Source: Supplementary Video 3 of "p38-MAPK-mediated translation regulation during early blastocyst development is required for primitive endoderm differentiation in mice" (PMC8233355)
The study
The authors culture mouse blastocysts with or without a chemical inhibitor of p38-MAPK (SB220025, dissolved in DMSO) and study what this kinase does during blastocyst maturation, including formation of the fluid-filled cavity and the fate of inner cell mass cells.

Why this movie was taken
It is the untreated-side reference for live imaging of blastocyst size. It shows one representative control embryo (F1 hybrid C57Bl6 × CBA/W mice), magnified, in KSOM medium with amino acids plus DMSO only. Embryos were kept one per well in a 16-well dish in a PrimoVision imaging system. Single panel, grayscale transmitted light; no fluorescent marker. Blastocysts at this stage are enclosed by the zona pellucida. Imaged every 10 min for 24 h, from embryonic day 3.5 to 4.5 (143 frames). No clock or scale bar is visible in the frames seen. The paper measured equatorial area from such recordings.

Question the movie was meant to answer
How do the size, shape and outer boundary of a control blastocyst behave over this day of culture?

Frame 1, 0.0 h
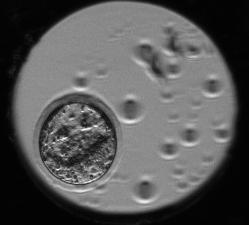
The mouse blastocyst is a fluid-filled ball of cells: an outer epithelium, the trophectoderm, surrounds a cavity (the blastocoel) and a cluster of inner cells that will form epiblast and primitive endoderm. From other work, trophectoderm cells pump sodium inward through basolateral Na+/K+-ATPase, water follows partly through aquaporins, and tight junctions keep the fluid from leaking out. Pressure then stretches the epithelium against the zona pellucida, the glycoprotein coat left from the oocyte, so embryo size reports the balance between pumping, leakage and shell resistance. The study asks whether p38-MAPK supports this filling; this embryo received only DMSO, so it shows the unperturbed course.

At E3.5 the embryo is compact, slightly oval and smooth in outline, which fits a sealed outer epithelium. It already lies close against the inner face of a zona that is still thick and continuous, so little perivitelline space remains. Its interior is granular nearly throughout, with a paler region near one pole and a dense band across the middle. The paler region may be an early cavity and the band inner cells, but overlapping cells in transmitted light prevent a firm assignment. Expansion is probably at an early stage, with the shell not yet visibly thinned.

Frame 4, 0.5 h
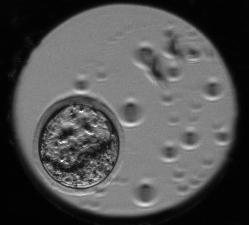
The trophectoderm is filling the embryo faster than fluid leaks out. The embryo widens a little in each successive frame and ends about 4% broader and 3% longer, which is roughly 7% more equatorial area in half an hour. The outline stays smooth and becomes slightly rounder, as expected when internal pressure pushes on a sealed epithelium. Pumped sodium followed by water is the likely driver, since cell growth or division would hardly add this much so quickly, though a small tilt of the embryo could add to the apparent gain.

The zona remains continuous and its outer edge moves less than the embryo does, so the embryo is probably using up the last perivitelline space and beginning to press on the shell. Inside, the dense band sharpens into an arc and the pale lines beside it break up. Cells are probably being rearranged around a growing cavity, but a slight focus change could look similar, and the inner cell mass still cannot be assigned.

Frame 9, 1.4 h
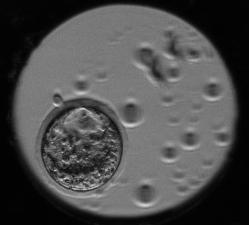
The trophectoderm keeps filling the embryo until 0.8 h, then loses fluid abruptly: within one frame, at 1.0 h, width drops by about 3%, roughly 6% of equatorial area. Refilling begins in the next frame and restores nearly all of it by 1.4 h, so the hour brings little net gain. The loss is small but sharp, with both flanks moving inward, which fits a brief leak or contraction of the epithelium better than a tilt; mouse blastocysts are known to pulse in this way.

Inside, a pale, smoother region with angular bright borders clears near one pole, probably the blastocoel coming into clearer view or fluid pockets merging. The dense arc also turns from slanted to nearly level, so the embryo is probably rolling as well, which could by itself reveal the cavity.

A small round body appears at the outer zona surface in the same frame as the loss and enlarges through 1.4 h. It may be a trophectoderm bleb or cell fragment squeezed through a local gap under pressure, and the shared timing hints that epithelium tore or slipped into that gap as fluid escaped. Attached material rolling into profile is still possible. No gap is resolved, and the remaining zona stays thick.

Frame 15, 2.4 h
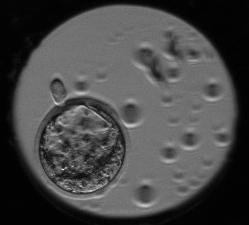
The blastocyst resumes steady filling: over the hour it gains about 6% in width and 3% in length, roughly a tenth in equatorial area. The pale region near one pole broadens at the same time, and its straight, bright margin lengthens. The blastocoel is probably enlarging and stretching its trophectoderm wall, while the granular cells stay packed toward the opposite pole. The zona's outer edge moves less than the embryo and the space between them narrows, so the shell is probably being compressed and thinned, though it remains thick.

The outer body enlarges rapidly until about 1.9 h, then largely holds its size. It tapers to a base that stays at one spot on the zona, and its interior is smooth with few granules. This favours a trophectoderm bleb pushed through a small gap over attached debris, although no channel is resolved. The plateau suggests that pressure and cortical tension have roughly balanced. Because the embryo keeps expanding, any leak here must be slower than filling.

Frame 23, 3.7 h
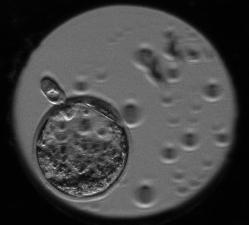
The trophectoderm keeps filling the embryo without a visible pause: over about 1.3 h width grows by roughly 6% and length by 5%, adding about an eighth to equatorial area. The zona is now measurably thinner away from the cavity pole, because the embryo advances more than the shell's outer edge. A gap remains beside the straight, bright wall.

The blastocoel probably enlarges with it, as the pale region spreads and granular cells crowd toward the opposite pole. Of the rounded spots in the pale area, the central one keeps its place while the embryo grows around it, so it is probably a mark on the well seen through the clearing cavity. The spots to either side may be trophectoderm cells or nuclei seen face-on, or small fluid pockets.

The outer body resumes elongating, so its earlier plateau was only a pause. Refractile material appears at its base around 2.9–3.0 h and reaches its middle by 3.7 h. This strengthens the case for a bleb still connected to a trophectoderm cell, with pressure probably driving cytoplasm or a vesicle through the zona; vacuole formation within the body is an alternative. Continued expansion argues that the epithelium remains sealed.

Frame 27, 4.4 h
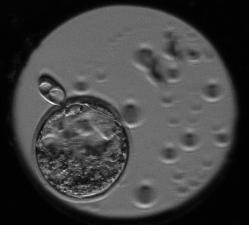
The trophectoderm keeps filling at its previous rate into the last free space beneath the zona: width rises by nearly 3% up to 4.2 h, then slips by about 1% at 4.4 h, perhaps a first slight leak or contraction, though so small a change lies near the limit of what can be measured. The formerly straight wall at the cavity pole bows outward and the shoulder beneath the outer body fills out, so the embryo becomes rounder. Fluid pressure probably pushes out the least supported stretches of epithelium while the shell resists elsewhere.

Inside, the pale half separates more clearly from the granular half from about 4.1 h. One rounded spot widens and its edge becomes a long, angular border, which makes debris unlikely there; it may be a fluid pocket merging with the blastocoel or a trophectoderm cell flattening, although rolling could contribute.

The outer body lengthens slightly. Its first refractile inclusion shifts toward the tip while a second appears at the base by about 3.9–4.1 h and swells through 4.4 h. Repeated entry at the base favours continued delivery of vesicles or fluid through the zona, though local vacuole formation remains possible. The embryo shows no collapse.

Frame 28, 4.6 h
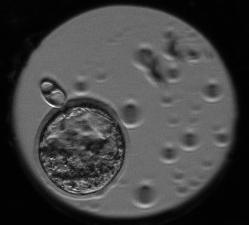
The blastocyst partly collapses, the first clear deflation in this movie: within one 10-minute frame it loses about 7% in both width and length, or roughly 14% of equatorial area. The trophectoderm has probably leaked blastocoel fluid through briefly opened tight junctions, since pausing the pumps alone should not empty it this fast. Actomyosin contraction or a dividing cell could have triggered the leak, but neither is visible. The shrinkage is nearly even in both directions, so rolling is an unlikely explanation.

The epithelium pulls back from the zona nearly all round, most clearly at the cavity pole, reopening perivitelline space. The zona's outer edge also recoils slightly, which suggests that pressure had been stretching it elastically. The pale region persists, so the cavity has not emptied.

The outer body keeps both inclusions and moves inward with the shell without swelling, so the lost fluid did not collect there. The embryo's edge withdraws from beneath its base and no bridge is resolved, which weakens the idea of a broad open connection.

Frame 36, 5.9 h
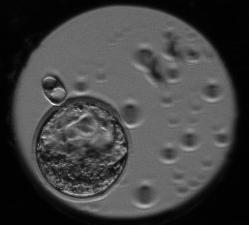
The trophectoderm has resealed and is refilling the embryo after its collapse. Width and length each recover by about 7–8%, roughly 16% in equatorial area, bringing the blastocyst close to its pre-collapse size. Refilling takes about 1.3 h, against a loss within 10 minutes. This supports a brief leak followed by slower sodium-driven water entry: pumps and most junctions must have remained functional. The epithelium closes much of the reopened space, and the zona's outer edge moves outward again, consistent with elastic reloading.

The pale region spreads and the granular mass retreats from the cavity pole, most clearly from 5.4 h, so the blastocoel is probably regaining volume. Bright lines there form an angular outline, probably borders of stretched trophectoderm cells. The rounded darker spot inside the outline has not moved as the embryo shrank and regrew, so it is probably a mark on the well seen through the clear cavity, not a nucleus.

The outer body tilts and becomes slightly shorter rather than swelling as the embryo refills. Its growth is therefore not simply tied to embryo pressure, which further weakens the case for an open connection.

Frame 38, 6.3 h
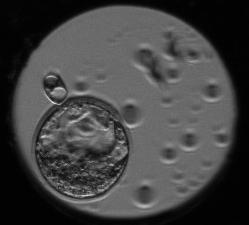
The trophectoderm keeps filling past the recovery with no sign of slowing: width gains about 2% in 20 minutes, at least the rate of the preceding refilling, and brings the blastocyst to its pre-collapse size or just beyond. The slight flattening on the flank of the granular half rounds out, and the zona's outer edge moves a little outward there. Free space is running out, yet shell resistance does not measurably hold filling back, and there is no sign of a second leak.

The blastocoel is becoming better defined. Its pale area now ends in a smooth, curved margin against the granular mass, and a steep boundary separates it from cells along one flank. Those cells are probably trophectoderm seen edge-on, pressed between cavity and zona, although a small roll or focus change could sharpen the same border. The second arm of the angular outline also clears, which favours borders between cells in the cavity wall over separate fluid pockets.

The outer body shifts slightly with the shell and keeps both inclusions without swelling, so it gains no obvious volume from this filling.

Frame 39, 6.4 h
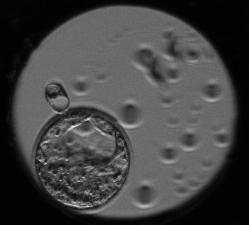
The blastocyst shifts and probably rolls a little within its well, without measurably filling or leaking: it moves by about a tenth of its diameter while the marks on the well stay put, and its width and length change by no more than 1–2%. The epithelium therefore appears to stay sealed. A free embryo may simply settle or tip, perhaps as its weight distribution changes, but the frames do not show the cause.

The angular borders move closer to the zona at the cavity pole, which supports rolling rather than sliding alone. In the new view, the blastocoel has a clearer roof and flank. The embryo slides over the rounded spot, which keeps its place among the well marks and now lies beneath the apex of the angular outline; it is therefore a mark seen through the transparent cavity rather than part of a cell. The sharper borders probably reflect tilt and focus, not ten minutes of cell remodelling.

The outer body travels with the shell, so it remains attached or stuck to it. Its slight shortening is probably foreshortening.

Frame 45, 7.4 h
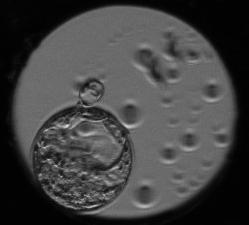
The trophectoderm rolls with its shell until 6.6 h, then fills steadily: by 7.4 h the embryo is about 5% wider and 3–4% longer, roughly 9% more equatorial area. Pumping again outpaces leakage, and the lateral zona is pressed thinner while the shell stays thick over the cavity pole.

The blastocoel widens, its curved boundary with the granular mass lengthens, and the roll gives an edge-on view of its wall. A thin, lens-shaped roof cell lies under the zona beside a thicker flank cell, so the trophectoderm is probably being stretched unevenly around the fluid. The earlier angular outline was therefore probably mainly the borders of these wall cells.

The outer body keeps its shape until 7.3 h, then abruptly tips sideways and looks rounder, leaving a tiny pointed stub beside its base. This is probably a narrow neck that has bent or broken, supporting a local tether through the zona; foreshortening may explain the rounding. The embryo does not shrink, so any break has not opened the blastocoel.

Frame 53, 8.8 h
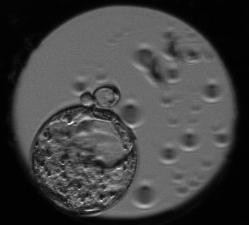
The trophectoderm keeps filling the embryo at about the same rate: over about 1.4 h width grows roughly 6% and length 3–4%, with no collapse. Pumping still outpaces leakage although the zona is now a thin rim along much of the flanks, so the stretched shell does not yet visibly slow it. The visible blastocoel widens only slightly. Its floor changes from a smooth arc to an angular corner beside the flank cell, probably as cells are pulled around the fluid, though a small roll could contribute.

A second outer body grows from the stub at the zona. It is a small cone at 7.6 h, a smooth sphere by about 7.9–8.1 h, then changes little. Bright borders in the trophectoderm converge beneath its base, which supports a bleb squeezed through a local gap near a cell junction. The stub was therefore probably this bleb starting and pushing the first body aside, rather than merely a broken neck.

The first body keeps its size while a large clear compartment becomes visible inside, perhaps from merging vacuoles.

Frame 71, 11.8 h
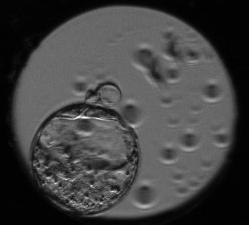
The blastocyst gains only about 2–3% in width over three hours, because it twice loses fluid and refills. At 9.0 h and again at 10.6 h, width drops by about 4% within a single frame, then climbs again at close to 4% per hour, nearly the earlier pace. Pumping has therefore hardly weakened; brief leaks now cancel most of its gain. The zona's outer edge steps inward each time, as expected when a stretched shell unloads. The small second bleb also becomes visibly smaller and squatter in the same frames and partly regrows between them, which suggests that it is still connected to the epithelium and shares its pressure.

The blastocoel nevertheless opens across the embryo, mostly after 9.8 h. Pale space reaches the far flank, the thick flank cell flattens and the granular mass is more confined to the opposite half. Fluid is probably thinning the wall and merging side pockets, though a small roll may contribute.

Two lens-shaped roof cells now meet at a bright, branched border beneath the outer bodies, strengthening the case that these emerged near a trophectoderm junction. The second body stays rounded until about 11.7 h and begins to crumple at 11.8 h, while the first clears to a smooth sphere of similar size, probably a degenerating fragment.

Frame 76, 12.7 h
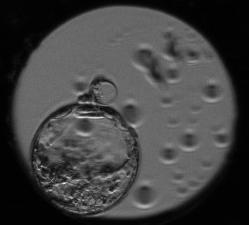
The blastocyst roughly holds its size for this hour while its inside keeps reorganising: width creeps up about 1% to 12.3 h and slips back by 12.7 h, with no collapse, so filling, leakage and shell resistance are roughly balanced. The blastocoel nevertheless spreads along the far flank. Between 12.0 and 12.5 h, granular cells there give way to smooth, pale space, and by 12.7 h a thin oblique line crosses it, probably the border of flattened trophectoderm cells seen face-on. Fluid may be thinning this wall or pushing cells toward the opposite pole, though the embryo is probably also rolling, since the outer bodies shift round with the shell.

In the roof, the oblique border turns nearly level and by 12.5 h encloses a thin lens between two other tapering cell profiles. The simple two-cell junction described earlier is therefore probably an overlap of at least three profiles, and its link to the outer bodies is less certain. The second body crumples between 12.0 and 12.3 h into a dark, granular remnant beside the shell and against the first. This smooth bleb has probably died or been pinched off. The granules along one side of the clear sphere are probably part of that remnant, though the sphere's own contents turning into view could look similar.

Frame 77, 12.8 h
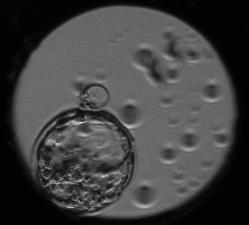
The blastocyst partly collapses again, in the largest loss so far in width, ending its period of balance: within one 10-minute frame the embryo loses about 10% of its width and roughly 5% of its length, or about 15% of equatorial area. Blastocoel fluid has probably escaped through briefly opened trophectoderm junctions, as in the earlier losses, though the trigger is again not visible. Space reopens between epithelium and zona along both flanks and the shell recoils inward, so stored pressure had been stretching it. The pale cavity persists, so the loss is partial. The roof cells look thicker, and rounded cell profiles stand out on one flank, as expected when a stretched epithelium relaxes.

With the epithelium withdrawn, the thick zona on one flank ends in what looks like a free tip, with a thinner segment starting just beyond. The shell may have cracked or thinned locally here, where a notch was already faintly present, but overlap could mimic a break. No cell protrudes. The outer bodies ride inward with the shell without swelling, so they did not take up the lost fluid.

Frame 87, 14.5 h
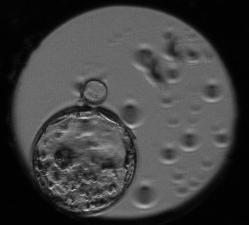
The trophectoderm has resealed and is refilling the embryo after this collapse. Width and length each rise by roughly 7–8% over 1.7 h, still leaving it about 3–4% narrower than before the loss. Recovery again takes far longer than the loss, which supports a brief junctional leak followed by pump-driven water entry. The flank space reopened by the collapse largely closes by about 13.7 h, and the zona's outer edge then moves outward as pressure returns.

The roof cells, thickened by the collapse, flatten into thin lenses and bright lines from 13.7 h onward, while granular material beside the cavity clears. The blastocoel is probably regaining volume and stretching its wall, though changing focus may contribute. A dark round spot with a bright lower rim emerges there by 14.2 h, but it resembles the well marks and need not be a cell.

The free-looking zona tip persists without an obvious bulge, so a local crack remains possible but has not become a hatching site. The outer sphere loses its granular side and shrinks slightly, consistent with a degenerating fragment turning.

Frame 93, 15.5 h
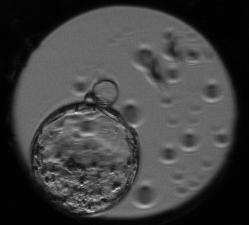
The trophectoderm completes the recovery: over the hour the embryo gains about 4% in width, or roughly 8% in equatorial area, without a collapse, and by 15.5 h it is back at about its pre-collapse width. Filling keeps the pace of the hour before. The shell's outer edge moves outward too, and the thick zona over the cavity pole thins, so pressure is now probably stretching the shell itself.

The thick flank beside the blastocoel flattens, mainly from 15.0 h, and its cell-rich side border thins, as expected if fluid stretches those cells. The dark spot drifts toward the middle and loses its round outline while the well marks stay fixed; it is therefore not simply a well mark, though the embryo could be refracting one beneath it.

The outer sphere slides sideways with its base, consistent with rolling. A small refractile body emerges beside it from 15.2 h, probably the shrivelled second body turning into profile, although a new bleb is possible. The free-looking zona tip blends into a smooth outline, which weakens the earlier suggestion of a crack.

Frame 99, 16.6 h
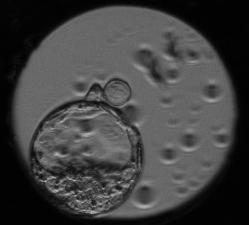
The trophectoderm keeps filling the blastocoel, and the shell now appears to yield unevenly. The embryo gains roughly 4% in width but only 1–2% in length, without collapse. Most of the extra width comes from one flank, which bulges beyond a notch that deepens from about 16.2 h. This lies near the earlier free-looking zona tip, so my suggestion that the crack case had weakened now looks premature: the shell may be thinned or split there, although no cell has clearly emerged.

The blastocoel clears first along one flank, then the other, leaving a dark mound between them until 16.2 h. By 16.6 h the two lobes share a nearly level floor above the granular mass, which probably includes the inner cell mass. Fluid may be merging pockets or flattening cells, though rolling could contribute. Several round spots emerge in the cleared area, most likely well marks seen through it.

The small outer body grows into a broad-based cone while the neighbouring sphere moves aside at constant size. This favours a new bleb pushed through the zona over the old shrivelled body turning.

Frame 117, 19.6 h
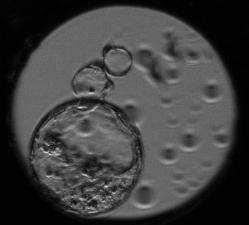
The trophectoderm fills the embryo to its largest width at 17.2 h, then loses fluid and refills, so the three hours bring little net gain. Width slips about 2% at 17.4 h, then drops about 5% in a single frame at 18.1 h and regains nearly all of that by 19.4–19.6 h. Refilling runs close to 4% per hour, as before, so leaks rather than failing pumps seem to set the ceiling.

The new bleb shares this cycle. It acquires clear compartments by about 17.2 h, swells into a dome by 17.9 h, then shrinks to a small cone in the same frame as the embryo's drop. It regrows beside the refilling embryo and by 19.6 h is a broad dome about a third as wide as the embryo. The joint collapse argues for a living protrusion coupled to the trophectoderm, probably a hernia through a local zona gap and perhaps an early hatching site, over swelling of a detached fragment. Fluid may pass between the two, or one contraction may empty both. Bright lines converge beneath its base. The old sphere is pushed outward without growing, carrying a dark cap that is probably the shrivelled second body. The notched flank shows no comparable outgrowth, making it a less likely exit.

The blastocoel persists, but its floor becomes uneven and a dark, granular cluster appears beside one flank from 19.3 h. It may be a rounded or dying cell, or inner cells brought into focus by rolling.

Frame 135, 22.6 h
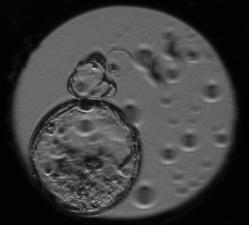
The blastocyst and its hernia lose fluid and refill together. At 19.8 h the broad dome crumples within one frame, losing around 40% of its outline, and embryo width drops by about 4% in that same frame. Both recover over the next hour, the dome largely reinflated by 20.6 h. Smaller joint dips follow at 21.6 h and, more faintly in the hernia, at 22.3 h, when the embryo loses about 2%. The hernia grows larger with each cycle and by 22.6 h carries a large round compartment and a side lobe, while embryo width keeps returning to about the same ceiling. Such recovery favours a living trophectoderm protrusion over a dead fragment. The shared timing suggests that it is hydraulically or mechanically coupled to the blastocoel, although fluid passing between them is not visible. In other mouse blastocysts hatching through a small hole, the part outside the zona also expands and collapses repeatedly, which was attributed to fluid from the inner part entering a pouch unconfined by the shell [PMC5383253].

A dark cup deepens beneath the hernia's base while the roof epithelium straightens toward it, perhaps because the tissue is anchored in a zona gap. The old sphere loses its refractile edge by 19.9–20.1 h and stays a pale ghost, probably because its membrane ruptured.

The granular flank cluster rounds into a sharply bordered body at 20.1 h, then becomes smaller granules. Cell death with fragmentation is likely, though division or a focus change remains possible. The opposite blastocoel margin turns angular from 22.1 h, probably from cell rearrangement or rolling.

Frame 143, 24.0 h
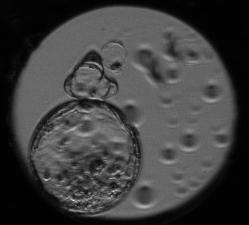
The hernia and the main blastocyst swell, collapse and start refilling together. The protrusion's large compartment expands until 23.2 h, when it fills most of a smooth dome, then shrinks by over a third in one frame at 23.3 h; embryo width falls about 4% in that same frame. Both partly recover by 24.0 h. Curved, cell-like profiles line both sides of the protrusion, so it is probably a pouch of several trophectoderm cells rather than one swollen cell. Its fluid may be pumped locally or pushed in from the blastocoel. Joint collapse favours a shared fluid space or a shared contraction, but no channel is resolved. The main cavity loses only a small part of its fluid, so any opening must reseal quickly.

The angular blastocoel corner folds into looped borders by 23.3–23.5 h and is gone by 23.8 h, while rounded profiles spread through the granular half. Rolling or cell rearrangement could explain this.

By E4.5 the embryo is much larger than at the start despite repeated losses, though slightly narrower than at its 17.2 h peak. It remains within a thinned, mostly intact-looking zona, with a probable early hatching site but no escape.

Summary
The blastocyst behaves as a pumped, leaky shell with a sawtooth rhythm. From other work, trophectoderm moves sodium inward, water follows, and tight junctions hold the fluid while the zona resists. Here width grows at a nearly steady 4–6% per hour whenever it is filling, and falls abruptly, each time within one frame. Two losses are large, at 4.6 and 12.8 h (about 15% of equatorial area each). Smaller ones, about 2–5% of width, come at 1.0, 9.0, 10.6, 17.4, 18.1, 19.8, 22.3 and 23.3 h, with a faint one at 21.6 h. Filling wins for the first 9 h. Later the losses come closer together and cancel it, so the plateaus reflect repeated leaks more than failing pumps. The 4.6 h loss is refilled by about 6.3 h and the 12.8 h loss by about 15.5 h. Width peaks at 17.2 h.

Meanwhile small bodies emerge at the zona over the cavity pole at about 1.0, 7.4–7.6 and 15.2 h. The last becomes a large protrusion, probably herniated trophectoderm, which collapses in the same frames as the embryo at 18.1, 19.8 and 23.3 h. The embryo does not escape its shell. The inner cell mass was probably within the granular half, but was never resolved.

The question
The movie answers it for this embryo, and only for this one. Equatorial area ends roughly 1.7–1.9 times its starting value, depending on whether the thinned shell is counted, with most of the gain by about 9 h (compare 0.0, 4.4, 8.8 and 24.0 h). Growth is stepwise rather than smooth, so any single time point can fall just before or just after a loss. A slightly oval embryo becomes rounder, with slight flank unevenness from 16.6 h. The zona thins, stretches and recoils with each larger loss, and its integrity at the protrusion site is doubtful. Areas are approximate because the embryo rolls and the epithelium–shell border blurs. In the companion 16-well control recordings more than half of the embryos carry material outside the zona by the end, so the protrusion is not peculiar to this one. The movie cannot show any p38-MAPK effect.

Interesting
Embryo and hernia lose volume together. A shared fluid space, or one contraction emptying both, would explain this, and I am fairly confident of the coupling but not of the route. Repeated collapse of the outside part, fed by fluid from inside, has been proposed for mouse blastocysts hatching through a small hole [PMC5383253]. Dye injected into the blastocoel, with membrane and nuclear labels, would test connection and cellularity.

Bodies emerged repeatedly from about the same zona region, the first in the same frame as the 1.0 h loss. A persistent gap is likely. In fertilized mouse embryos cytoplasm exits through a zona breach attributed to sperm penetration under hypotonic shock [PMC5911372], so such a hole is one candidate, though not shown here. Imaging the zona surface before and during expansion would test it.

Losses are far faster than refilling, and in several cases, such as 4.4, 12.5–12.7 and 17.9 h, width slips by about 1% just before the larger drop. Brief junctional opening with elastic shell recoil fits well; the trigger is unknown. Imaging ZO-1, myosin and chromosomes every minute could separate contraction, division and junction failure.

A granular cluster beside one flank rounded up by 20.1 h, then became smaller granules. This may be a dying, fragmenting cell, perhaps from the inner cell mass; confidence is low because focus and rolling could mimic it. A live caspase reporter with lineage markers would test it.

